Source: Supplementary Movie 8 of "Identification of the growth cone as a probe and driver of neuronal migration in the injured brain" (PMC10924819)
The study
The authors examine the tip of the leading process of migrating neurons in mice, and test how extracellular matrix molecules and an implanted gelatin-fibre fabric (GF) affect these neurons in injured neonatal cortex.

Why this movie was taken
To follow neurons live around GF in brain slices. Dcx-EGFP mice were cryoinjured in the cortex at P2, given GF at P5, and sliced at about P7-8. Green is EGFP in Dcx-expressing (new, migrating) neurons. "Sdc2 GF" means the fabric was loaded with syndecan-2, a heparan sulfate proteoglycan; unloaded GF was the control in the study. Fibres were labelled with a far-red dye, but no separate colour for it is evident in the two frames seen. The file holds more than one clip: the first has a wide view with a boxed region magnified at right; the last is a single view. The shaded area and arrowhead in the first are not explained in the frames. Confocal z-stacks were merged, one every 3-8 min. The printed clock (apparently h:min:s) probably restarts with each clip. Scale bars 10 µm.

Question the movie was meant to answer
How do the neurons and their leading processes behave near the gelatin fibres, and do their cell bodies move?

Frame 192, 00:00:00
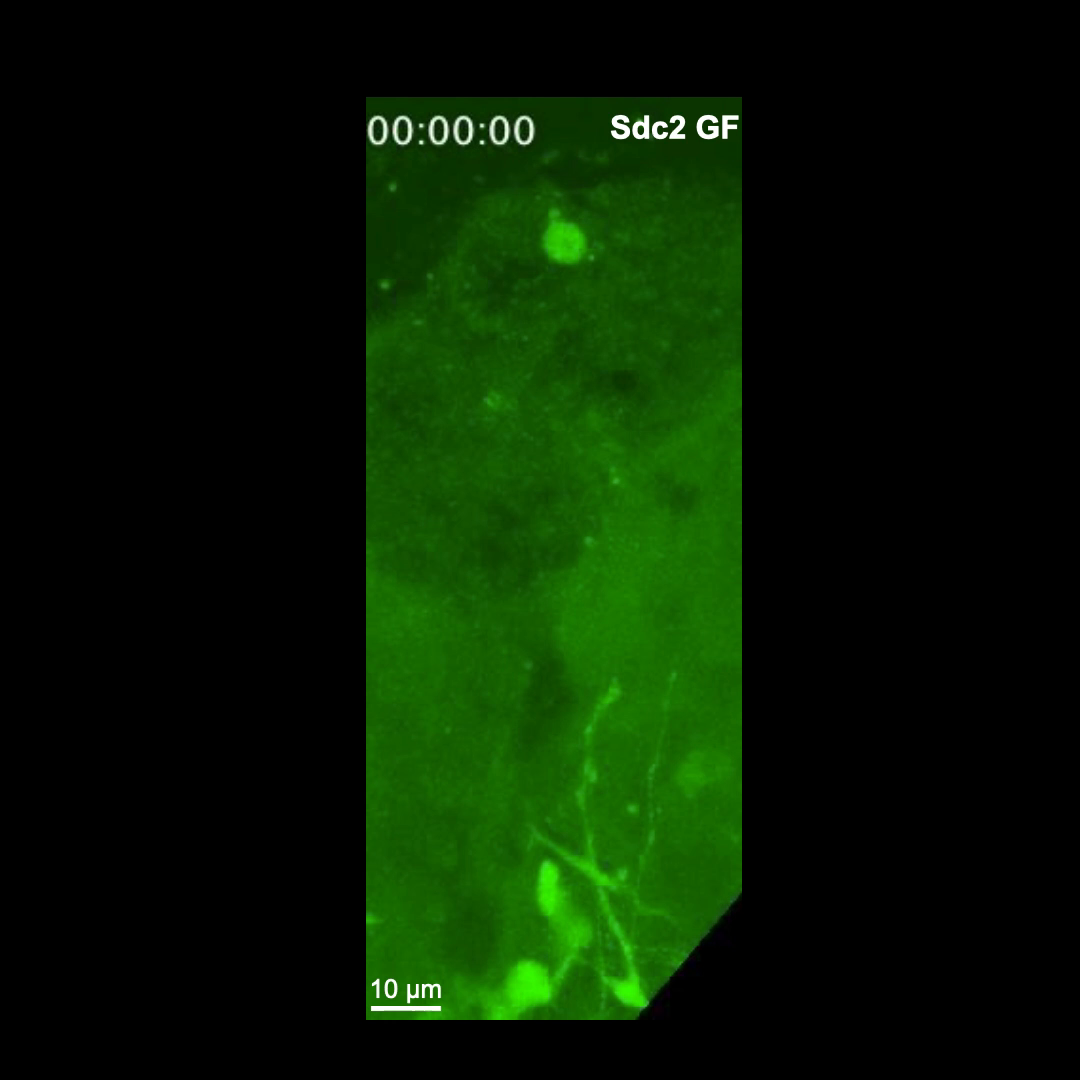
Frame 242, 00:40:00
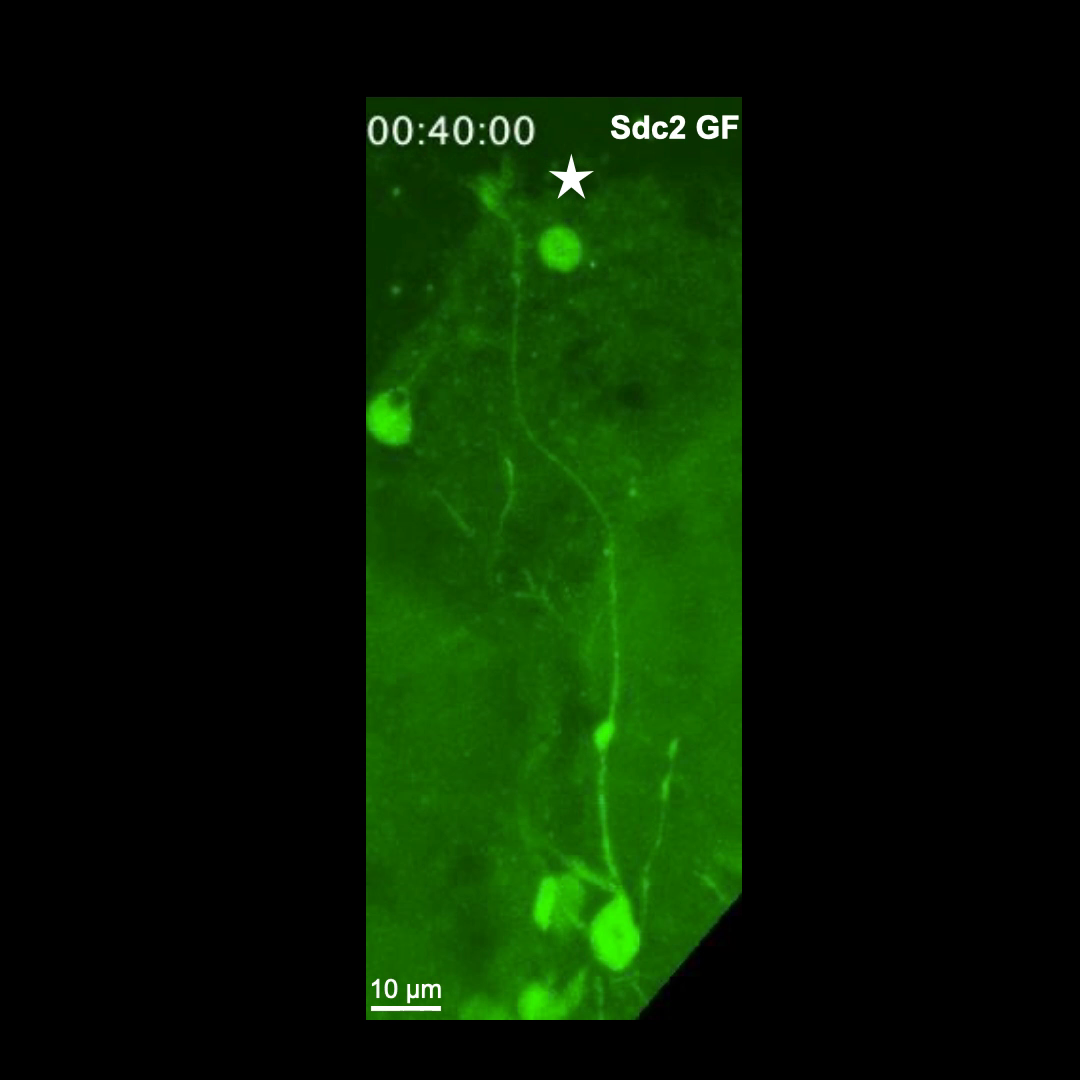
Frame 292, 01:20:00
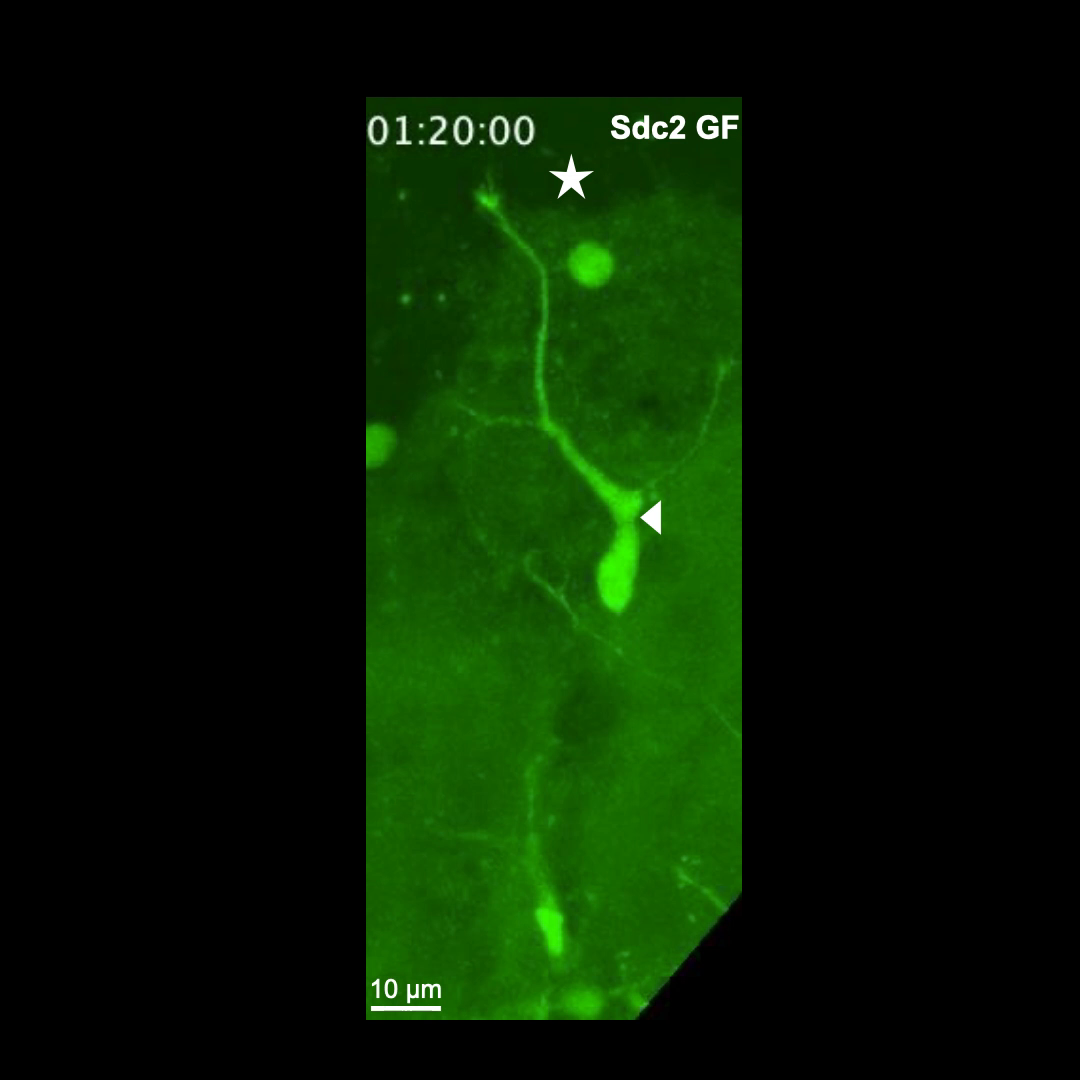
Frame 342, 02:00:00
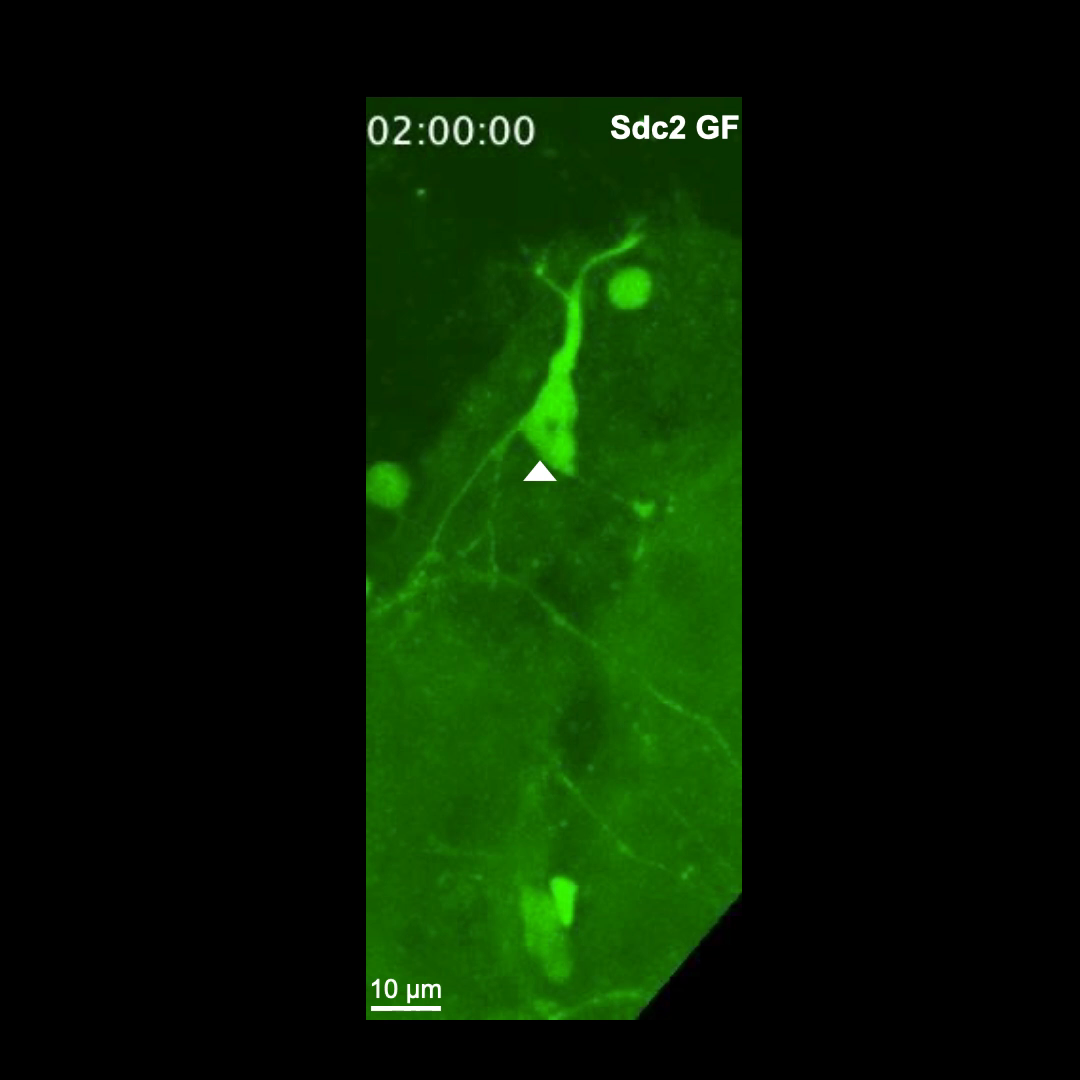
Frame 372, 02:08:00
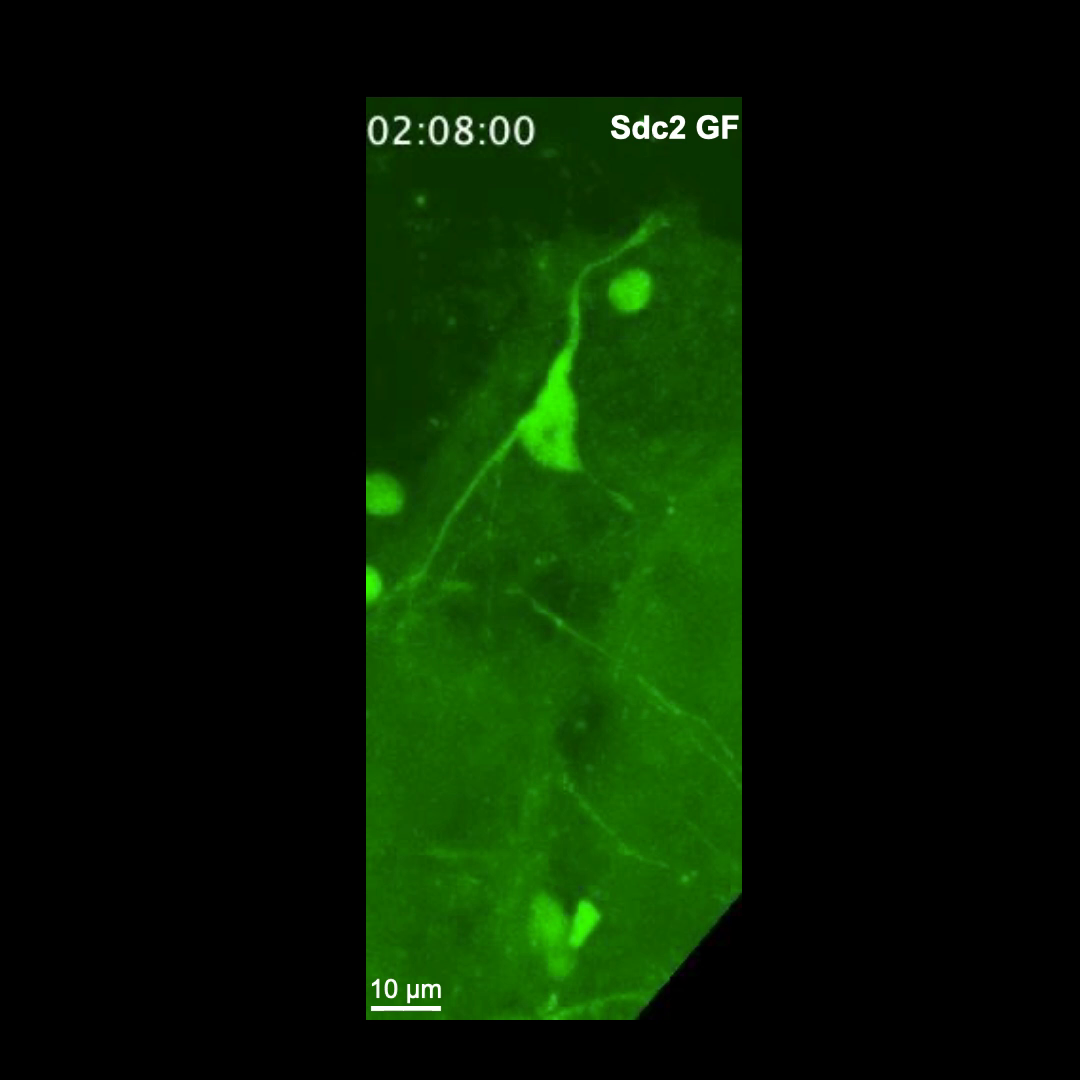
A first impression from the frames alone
Processes of two neurons meet repeatedly, then the rearward branch thickens. Seen: at 1:20-1:28 a fine branch arcs back from the leading neuron and its end lies at or very near the tip of the oblique process. By 1:36 that strand is no longer traced. The oblique tip then extends sideways at 1:52, and at 2:00 several fine strands overlap where the two meet. By 2:08 many of these have faded while the rearward branch is straight, thicker and brighter. Inference: the branch may be stabilised by contact with another neuron instead of by matrix or fabric, giving a cell-cell cue that competes with the forward route. The notes mention possible contact but not two encounters or the link with thickening.

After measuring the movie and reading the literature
Two neurons' branches overlap, then one brightens
In one injured mouse brain slice, fine branches of two young neurons came close or overlapped twice in a flattened image; after the first meeting the branch was lost and after the second it brightened just after the cell body reached its base, so contact cannot be told from ordinary branch turnover.

The tests that would decide the matter cannot be run: the stacks are merged in one colour, so contact cannot be shown, and there is only one neuron pair with two encounters.

What is seen is real. A young neuron reaches toward a syndecan-2-loaded fibre and moves its cell body after it, while putting out short-lived side branches. At 1:20-1:28 an arc from one of them ends a few micrometres from the branched tip of another cell's oblique process; it is broken at 1:36 and gone at 1:44. At 1:52 the oblique tip sends out a sideways strand well above blank lines, and at 2:00 several strands overlap. By 2:08 the rearward branch is 1.4 to 2.1 times brighter over its first 20 um. Fading of the rest is partial. The brightening is one 8-min step, because the last 41 frames repeat one image.

The inference that contact stabilised the branch is neither shown nor excluded. Against it: only 1 of 2 encounters was followed by strengthening; the gain lies near the cell body and is absent in the meeting zone; and the cell body comes from about 18 um to about 3-4 um from the branch base between 1:44 and 2:00. The branch had also been as bright at 1:36, on another course, and a rearward strand was detectable at 1:44, marginally in its middle. For it: the distal part of the strand first appears at 2:00, where and when it overlaps the oblique strand.

My preferred account, turnover of side branches plus filling from the arrived cell body, also has evidence against it. At 2:00 the cell body was already in place but the first 8 um were no brighter than at 1:52, and the largest relative gain was 12-16 um out. A side branch without a partner did not prove a usable control. I therefore put this account at about 55%.

Supplementary Fig. 7c prints the first arc, unmarked, in its 72 and 80 min panels and stops at 88 min, before the second encounter. Fig. 6j marks growth cone, filopodium and swelling of the same cell. No text found discusses contact between two neurons' branches. Side branches lasting about half an hour are established in interneurons, and dynamic adhesive junctions at neuroblast process contacts are published. Movies 5 and 9 gave no second case. What remains new is one unproven sequence, a lead for two-colour unmerged imaging aligned to cell-body arrival.

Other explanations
(1) Contact stabilises the branch (first reader), about 20%. For: 1 of 2 encounters was followed by strengthening; the distal strand appears at 2:00 in the zone the oblique tip reached at 1:52. Against: the other encounter was followed by loss; the meeting zone itself did not brighten from 2:00 to 2:08; soma arrival coincides; contact unproven.
(2) Contact causes withdrawal, about 10%. For: arc lost after meeting 1, vertical strand dimmed after meeting 2. Against: main strand persisted, lateral strand mostly persisted; at 1:36 the oblique tip had advanced rather than withdrawn.
(3) Another partner: the strand ends at the crop edge near a third round bright cell, about 10%; not testable beyond the crop.
(4) Focus or gain change, about 5%: background steady and no splices, but local depth shift cannot be excluded.
Crossing at different depths with no contact is compatible with the favoured account.

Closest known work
Nearest: PMC13542502 (opened), a related neonatal cortical injury study: punctate adherens junctions at neuroblast-neuroblast contacts in culture, more frequent where leading processes take part, forming and dissolving. Same kind of contact; differs in not linking it to survival of a side branch. PMC7642122 (opened): control MGE interneurons form 1.18 interstitial side branches per hour lasting 28.8 min; same turnover, embryonic cells in culture, neighbour contact not scored in passages read. PMC11178813 (opened): injury raises adhesion between new neurons and impairs migration. PMC1950908 (opened): radial glial contacts alter or spare interneuron paths; glial partner. PMC3788765 (not opened, abstract): transient dendritic filopodia contacts. Left as new: only this one two-encounter sequence, without proof of contact.

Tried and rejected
A right-hand side branch without partner seemed to brighten (area 41 to 106), but on one fixed path it only went 10.3 to 14.1 before fading to 7.6; dropped as a control. A 'straight at 1:44' value depended on chosen waypoints and the middle is only marginally above blank; softened. A fixed corridor missed the 1:44 strand because it lay outside it. Automatic soma centre at 1:52 is wrong with and without masking. Drift correction inconclusive at 2:00-2:08 because moving cells dominate. Gain change and splices rejected. Clip 1 too crowded for a second case.

